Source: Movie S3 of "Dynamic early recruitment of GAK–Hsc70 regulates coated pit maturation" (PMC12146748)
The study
The authors work with ARPE-HPV cells, a human retinal pigment epithelial line (ARPE19-HPV16). GAK is a multidomain protein known to recruit the chaperone Hsc70 to remove clathrin from coated vesicles. They deplete or mutate GAK and follow clathrin-coated structures at the plasma membrane by live TIRF microscopy, which shows only fluorescence close to the coverslip.

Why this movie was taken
It compares cells carrying different versions of GAK. Endogenous GAK is knocked down by siRNA in all three panels, and each line stably expresses siRNA-resistant GAK-mRuby: normal (left, WT), mutated to impair clathrin binding (middle, clathrin*), or mutated in the J domain so that it cannot recruit Hsc70 (right, J*). Cells also express eGFP-CLCa, a tagged clathrin light chain; the grey signal is presumably this clathrin channel, though the caption does not name it. One frame per second for 7.5 min, played 25 times faster. No clock is printed. Scale bars 5 µm.

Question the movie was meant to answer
Do the clathrin-binding and Hsc70-recruiting functions of GAK matter for the appearance and behaviour of clathrin-coated structures, and if so, how?

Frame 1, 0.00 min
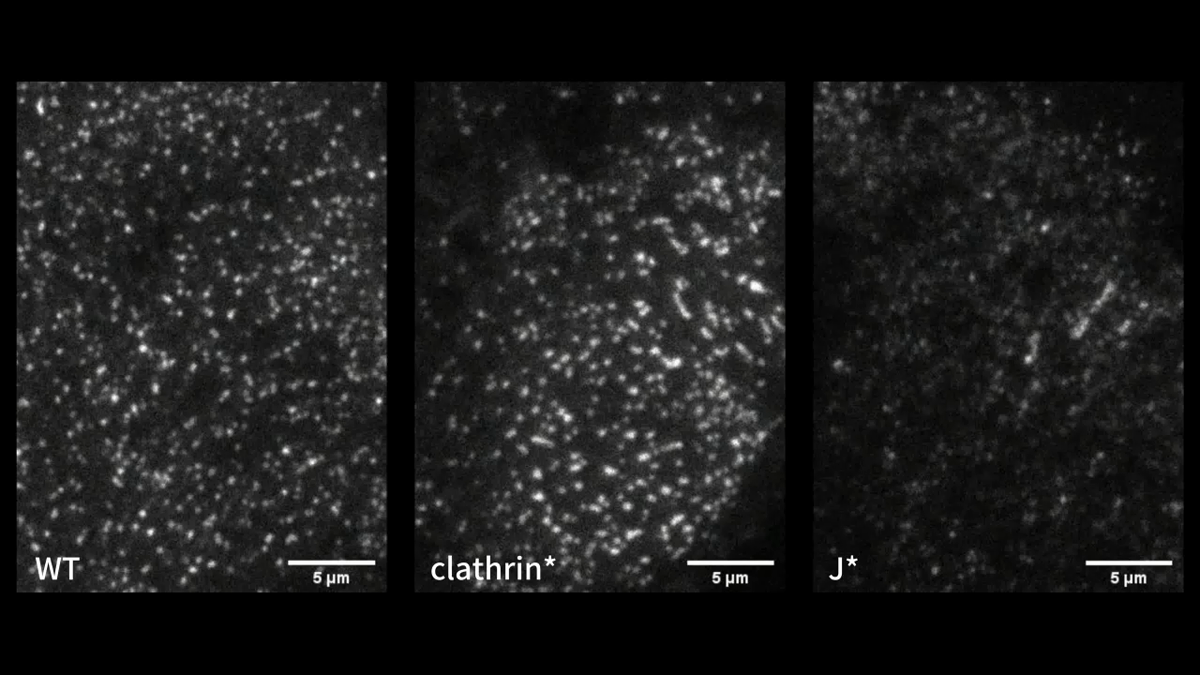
Clathrin triskelia, recruited by adaptors such as AP2, assemble on the inner face of the ventral plasma membrane into lattices that gather cargo and bend into pits. In the established pathway, dynamin cuts the finished pit free, then GAK or its relative auxilin binds the coat and uses its J domain to bring in Hsc70, whose ATP hydrolysis pulls triskelia off so they can be reused. Each rescue line separates one of these steps: clathrin* GAK should engage coats poorly, whereas J* GAK can still bind them but cannot call in the chaperone.

At this moment, the WT-rescued cell holds many discrete, mostly near diffraction-limited clathrin puncta of varied brightness, as expected if coats of different ages and sizes coexist. The clathrin* cell carries brighter, often larger coats, some elongated, which could be clustered pits or extended lattices. The J* cell has mostly faint, small puncta and a few elongated patches, so its membrane coats probably contain less clathrin. One possibility is that failed uncoating traps triskelia elsewhere and starves new pits. Differences in eGFP-CLCa expression, adhesion or display scaling between single cells could also contribute. One frame cannot show lifetimes or turnover.

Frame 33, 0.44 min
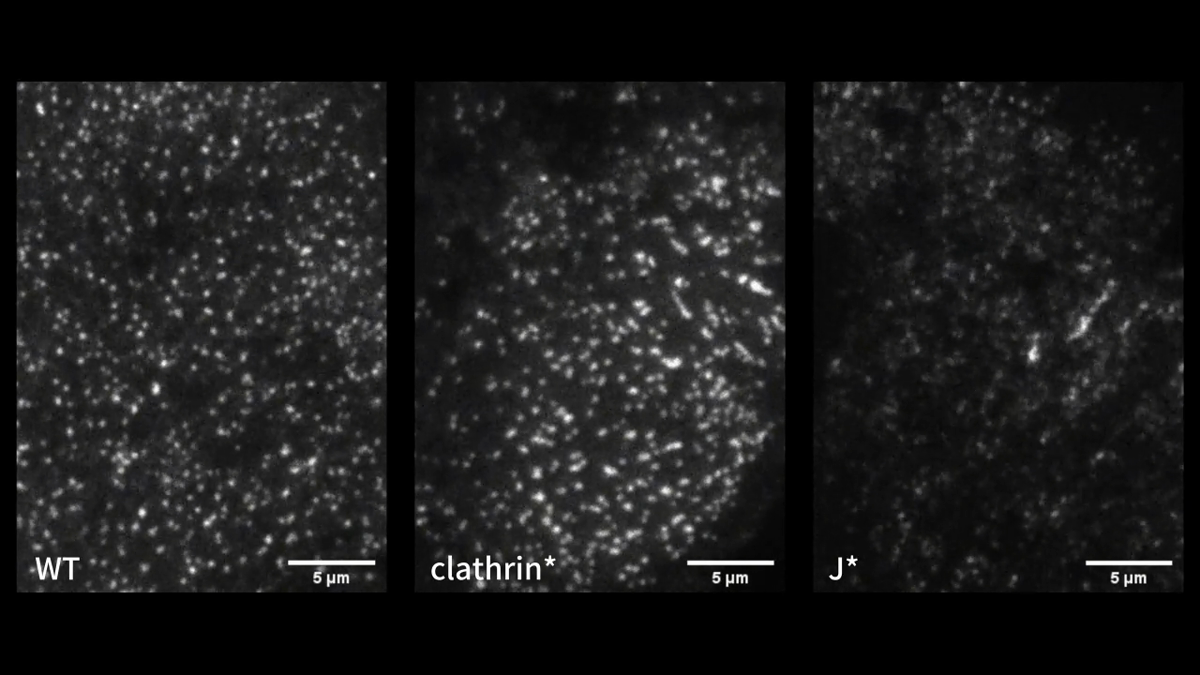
The three cells now separate by how long their coats stay put. In the clathrin* cell, most coats, including the elongated ones, hold position and brightness over these 26 s: nearly nine in ten of those present at the start are still there. That is expected of slowly maturing pits or stable lattices, but it is too short to call them stalled, since pits in many mammalian cells last about half a minute to well over a minute. The WT cell keeps about three quarters of its puncta, while individual bright ones appear or vanish among them, consistent with coats assembling and leaving out of step.

The J* cell differs most: only about a quarter of its faint puncta can be followed this long, and about a third lose most of their signal from one second to the next, which very few equally bright WT puncta do. Two elongated clathrin patches and a shorter streak beside the longer one persist from the first moment and fluctuate without steady growth. The brief spots could be small coats that fail to stabilise, as expected if assembly-competent triskelia are scarce, or clathrin-bearing vesicles or cages passing through the TIRF field. Noise exaggerates flicker in such dim spots, and without a membrane or AP2 marker these cannot be told apart.

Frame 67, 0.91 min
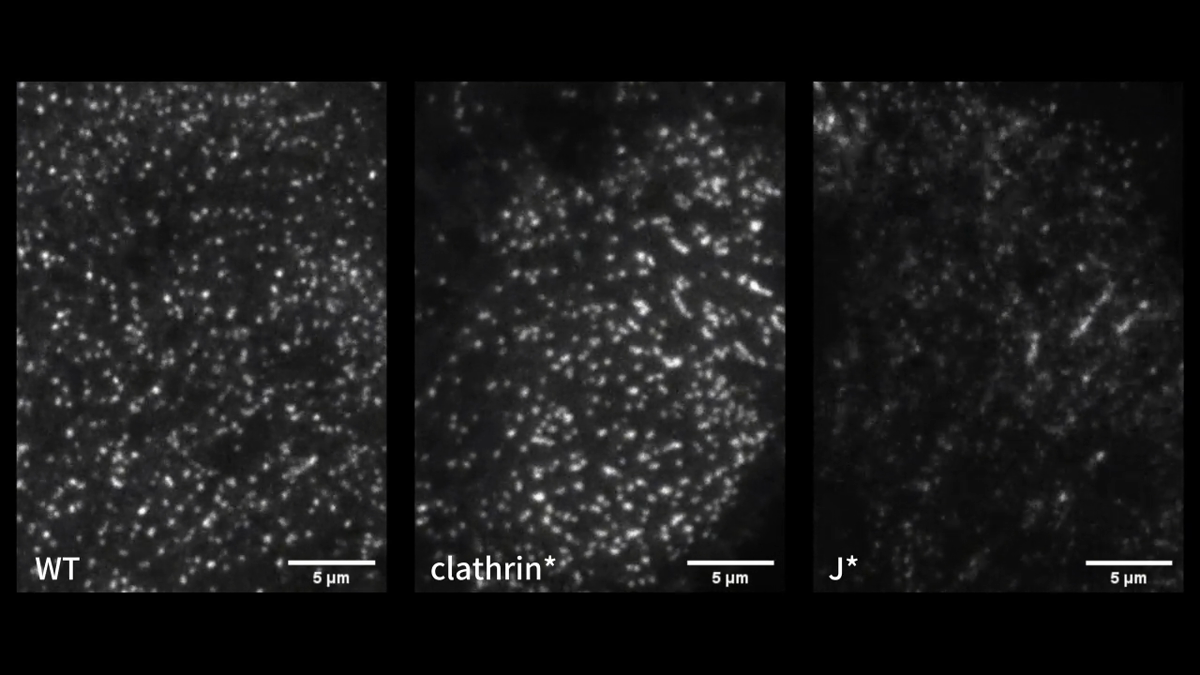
In the J* cell, clathrin stays gathered at a few fixed sites while the rest of the membrane fails to build a stable population of coats. The two elongated patches hold their place and orientation for the whole 28 s, but their brightness jitters from second to second and bright beads come and go along the longer one. That fits a row of small coats or clathrin-bearing vesicles gathered at one site better than one rigid lattice. The third, shorter streak beside the longer patch has also been there since the start; it is roughly parallel to it and reaches one of its brightest moments at the end. The shared orientation hints at guidance by adhesions or the cytoskeleton, though neither is labelled. Elsewhere only about one faint spot in six from the start can still be followed.

In the clathrin* cell, about four in five of the starting coats, including the elongated ones, have now stayed for almost a minute, still within a normal lifetime for many pits. In the WT cell only about half of them have, yet overall density holds, so coat formation and loss look roughly balanced while running faster than in the clathrin* cell.

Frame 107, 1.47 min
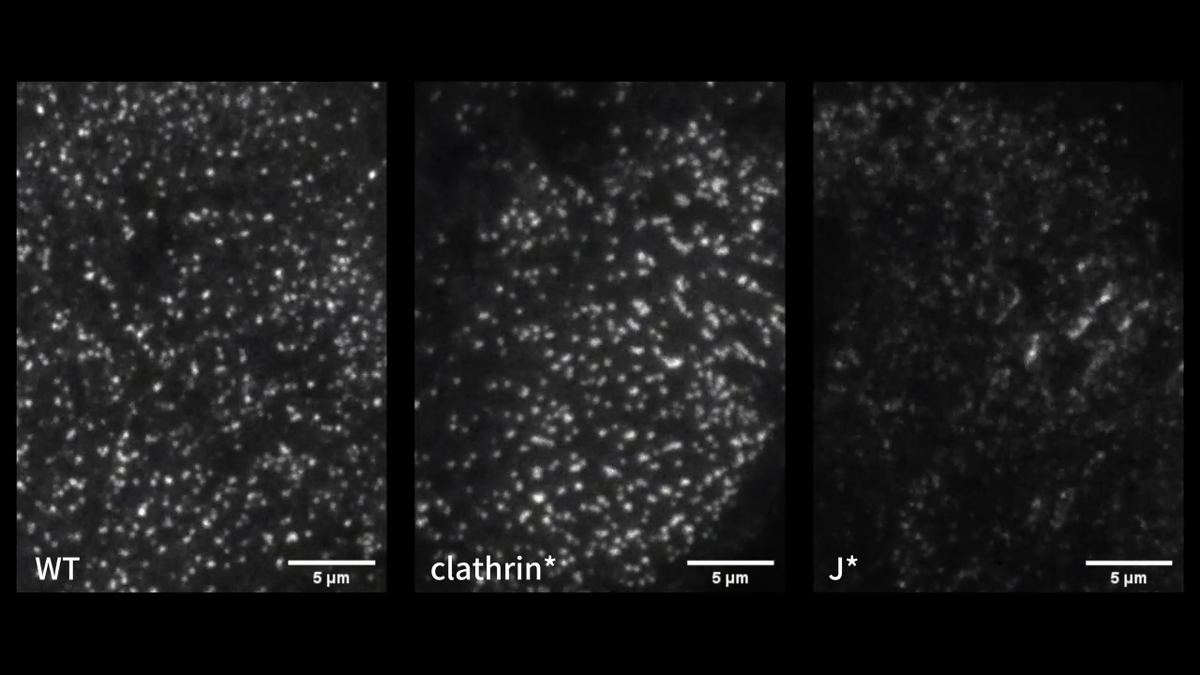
In the J* cell, clathrin keeps occupying the same few sites without the coat population recovering elsewhere. The two elongated patches and the third streak are still in place, the third mostly as shifting spots. A spot just beyond the tip of the longest patch brightens, dims and brightens again within about 20 s, which suggests repeated coat assembly or vesicle visits, or one object moving in depth. A thin, faint line roughly parallel to the longest patch, until now marked by dim spots, also becomes sharper and ends slightly hooked. It could be a clathrin-bearing tubule or vesicles aligned on a cytoskeletal track; a rigid flat lattice seems less likely.

In the clathrin* cell, about 70% of the starting coats have now lasted nearly 1.5 min, including several elongated ones, against about 40% in the WT cell, so a long-lived fraction is likely. Turnover is not abolished, because a bright elongated coat near the cell margin loses over a third of its signal between about 1.0 and 1.3 min and breaks into smaller pieces. The WT cell again replaces individual puncta while holding its density.

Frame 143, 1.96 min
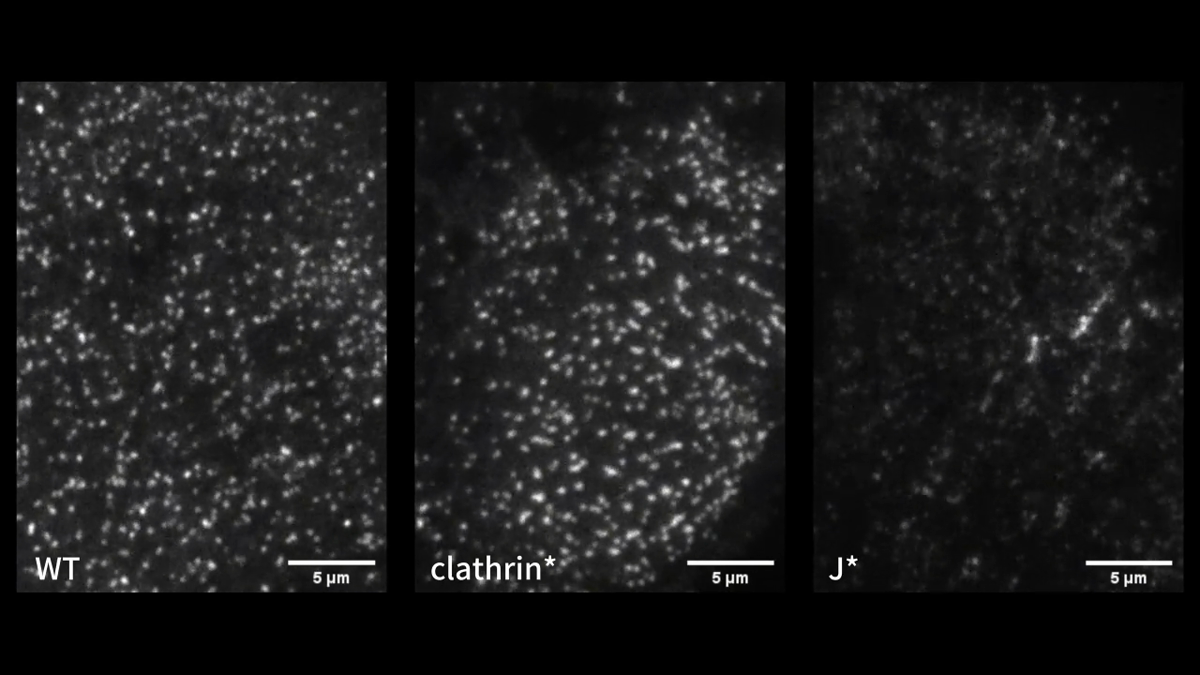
In the J* cell, clathrin redistributes within long-lived sites rather than leaving them. The longer patch smooths into an almost continuous streak for several seconds, then becomes beaded and uneven again, with the same position and orientation. This weakens my earlier preference for a row of separate coats: clathrin could also be loading along a shared tubule or elongated membrane, or packed vesicles could be shifting in depth. The thin hooked line loses about a third of its contrast but stays faintly visible in the same place, so it too marks a fixed site rather than a carrier in transit. The third streak becomes fuzzier and then thinner again without losing its overall clathrin signal.

The clathrin* cell still holds about two thirds of its starting coats near 2 min, extending the long-lived fraction. The WT cell, at steady density, has replaced about two thirds of its own. Some WT coats persist as well, so the two cells differ in how many coats are long-lived, not in whether such coats exist.

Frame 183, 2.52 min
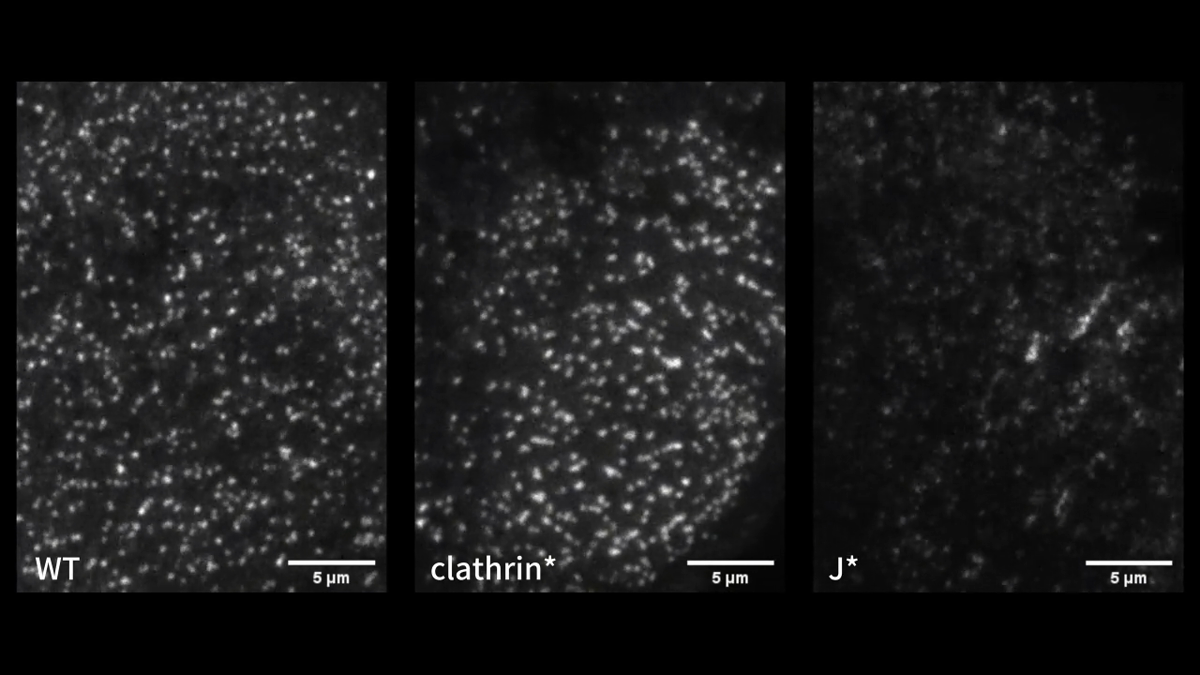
In the J* cell, clathrin signal at anchored sites fluctuates within seconds, faster than a coat is likely to be dismantled and rebuilt. The shorter patch flares near 2.13 min, falls to about half of that within 4 s and is back at its usual level a second or so later, in the same place and without ever going dark. The longer patch stays bright through that dip, so a whole-field focus shift is unlikely. In other cells, clathrin exchanges at coated sites with time constants of roughly 10-20 s, driven by the Hsc70 machinery [PMC13695013], which J* GAK should not recruit. I therefore lean toward vesicles or a tethered tubule shifting within the evanescent field, although movement is not resolved here and noise adds to such short jumps. A compact spot just beyond the tip of the longer patch also flickers yet keeps its site, while most faint spots elsewhere still fail to build into lasting coats.

The clathrin* cell keeps about 65% of its starting coats, including a bright elongated one near its centre, past 2.5 min. The WT cell keeps fewer than 30% and continues balanced turnover.

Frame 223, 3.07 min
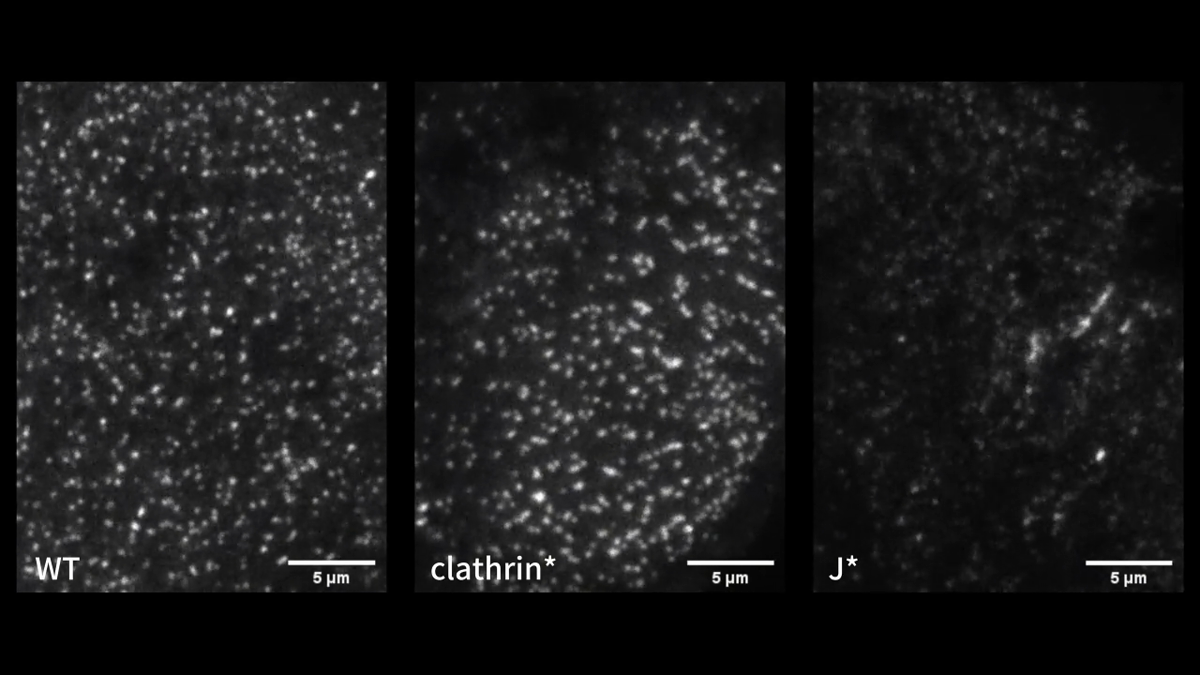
In the WT-rescued cell, coats finish at different tempos. One bright clathrin punctum holds for about 20 s, then fades over the next 10-15 s, while another flares and is largely lost within about 5 s. The slow fade could be gradual coat loss or inward movement through the evanescent field; the fast one looks more like abrupt departure or a brief visit. A short elongated coat also appears and persists for the last 10 s, so loss is again offset by new assembly.

In the J* cell, the third site is the one that changes lastingly: it loses roughly a quarter of its clathrin signal and stays dim through most of the interval. The two elongated patches keep their average signal, and the bead that is brightest along the longer one changes from second to second, as expected if coated carriers shift within it. A compact spot well below the patches, at a site clathrin has occupied since the start, roughly doubles in brightness for about 3 s at the end; the spot immediately below the shorter patch only blinks.

More than half of the starting clathrin* coats, including the central elongated one, now exceed 3 min, although one compact coat gradually gains clathrin.

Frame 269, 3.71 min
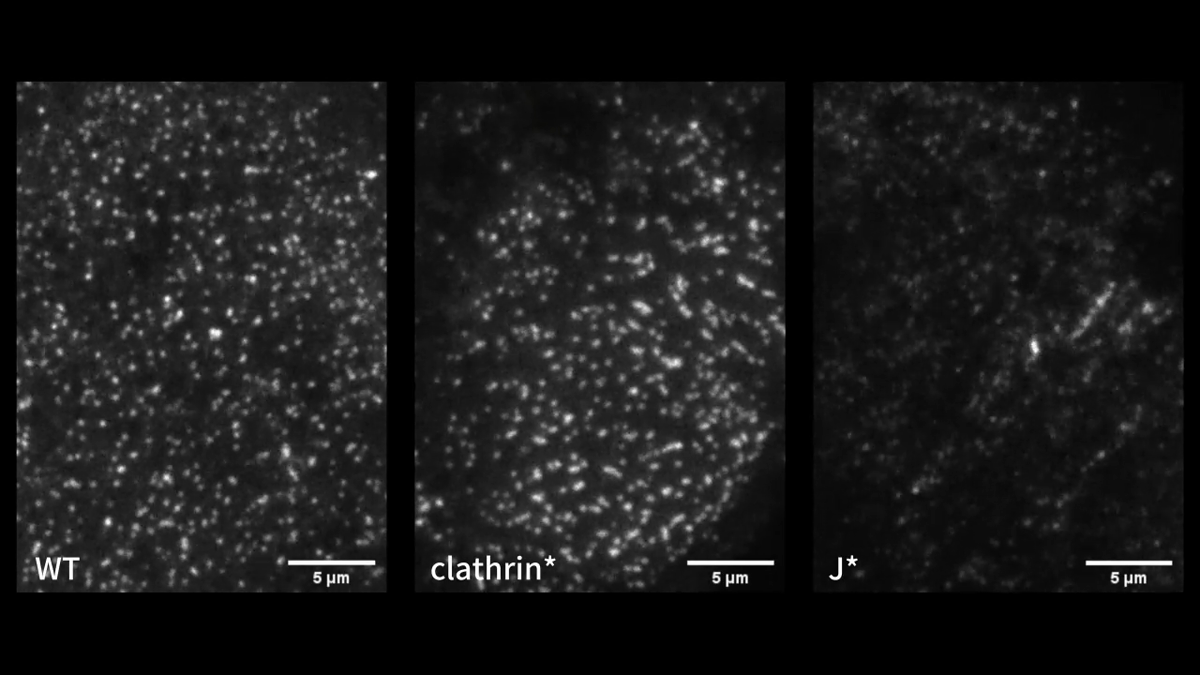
In the J* cell, clathrin signal varies independently at its two main sites. The shorter patch tightens from a loose cluster into a compact bright focus and is at its brightest, averaged over 10 s, near 3.4 min, while the longer patch shows no matching change. Shorter jumps at the two sites do not rise together, nor does one gain what the other loses. That argues against a shared focus shift and favours local clustering or shifting of coated carriers, although noise contributes. The compact spot farther below falls back within seconds to its earlier brightness but keeps its place, so it looks like a fixed coat that briefly gained clathrin, or a carrier passing over it, rather than an isolated visitor.

In the clathrin* cell, coats can still lose clathrin: a bright compact coat fades over tens of seconds, while the central elongated coat persists beyond 3.7 min. Slow fading could mean gradual disassembly or partial budding from a larger lattice.

In the WT cell, a bright punctum loses more than half of its signal within about 8 s, leaving a faint one behind, beside a paired coat that stays bright to the end of the interval. Neighbouring coats therefore finish independently, and some WT coats are also long-lived.

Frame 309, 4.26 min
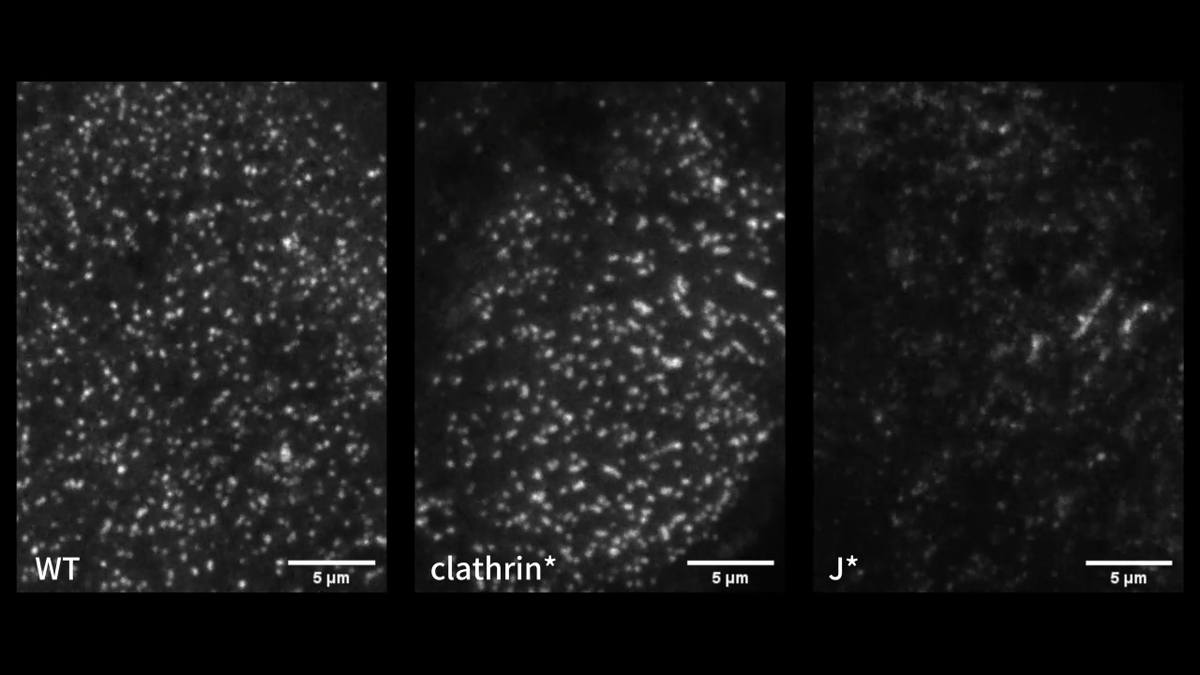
In the J* cell, clathrin builds up again at the third site, which regains the average signal it had lost around 2.8 min. Spots there line up into a straight streak parallel to the longest patch at 3.99 min, look broken a few seconds later, and form a bent, two-beaded streak by 4.26 min. The shorter patch meanwhile falls by about a fifth from its earlier peak and stays lower, while the longest patch keeps its shape. Recurrence at fixed sites suggests that an underlying membrane tubule, adhesion or cytoskeletal track outlasts the individual clathrin structures and repeatedly gathers them, although none of these is labelled. Elsewhere a minority of faint J* puncta hold their sites, but no WT-like coat population forms.

In the WT cell, the bright paired coat starts to finish: it splits into two dimmer spots from about 4.1 min and loses some 40% of its signal over the next 10-15 s, leaving a punctum that is still there at the end. That fits one of two closely spaced coats uncoating or leaving while its neighbour stays. A bright spot appears elsewhere, and overall density holds. About half of the starting clathrin* coats, including the central elongated one, persist past 4.2 min.

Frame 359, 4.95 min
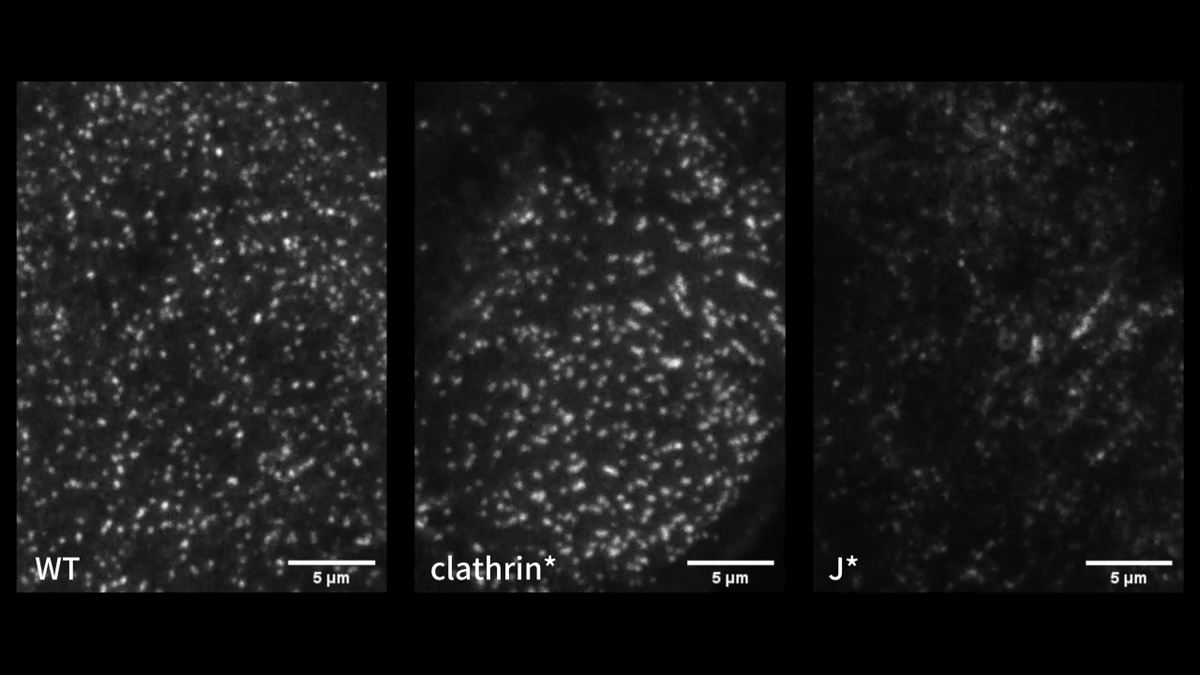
In the WT-rescued cell, single coats go through what look like complete growth-and-loss cycles, out of step with their neighbours. One punctum gains clathrin over about 10 s, stays bright for roughly 7 s, then drops abruptly within about 3 s. Another brightens over about the last 20 s as other coats fade. Slow gain followed by quick loss is what assembly, scission and Hsc70-driven uncoating would give, although departure from the evanescent field would look similar. In a crowded cluster of coats, a compact bright focus loses about a quarter of its signal within 7-14 s and dims further without disappearing, while smaller puncta around it remain, so the cluster is probably a hotspot of separate coats rather than one lattice.

In the J* cell, the third site passes from two beads to a single focus to a loose cluster, brightens again, and ends diffuse, while its average signal holds. The longest patch looks thinner at one end, and clathrin stays concentrated near these sites.

About half of the clathrin* coats seen at the start, including the central elongated one, persist to almost 5 min, against roughly one in eight in the WT cell, although a bright clathrin* coat near the upper margin gradually dims.

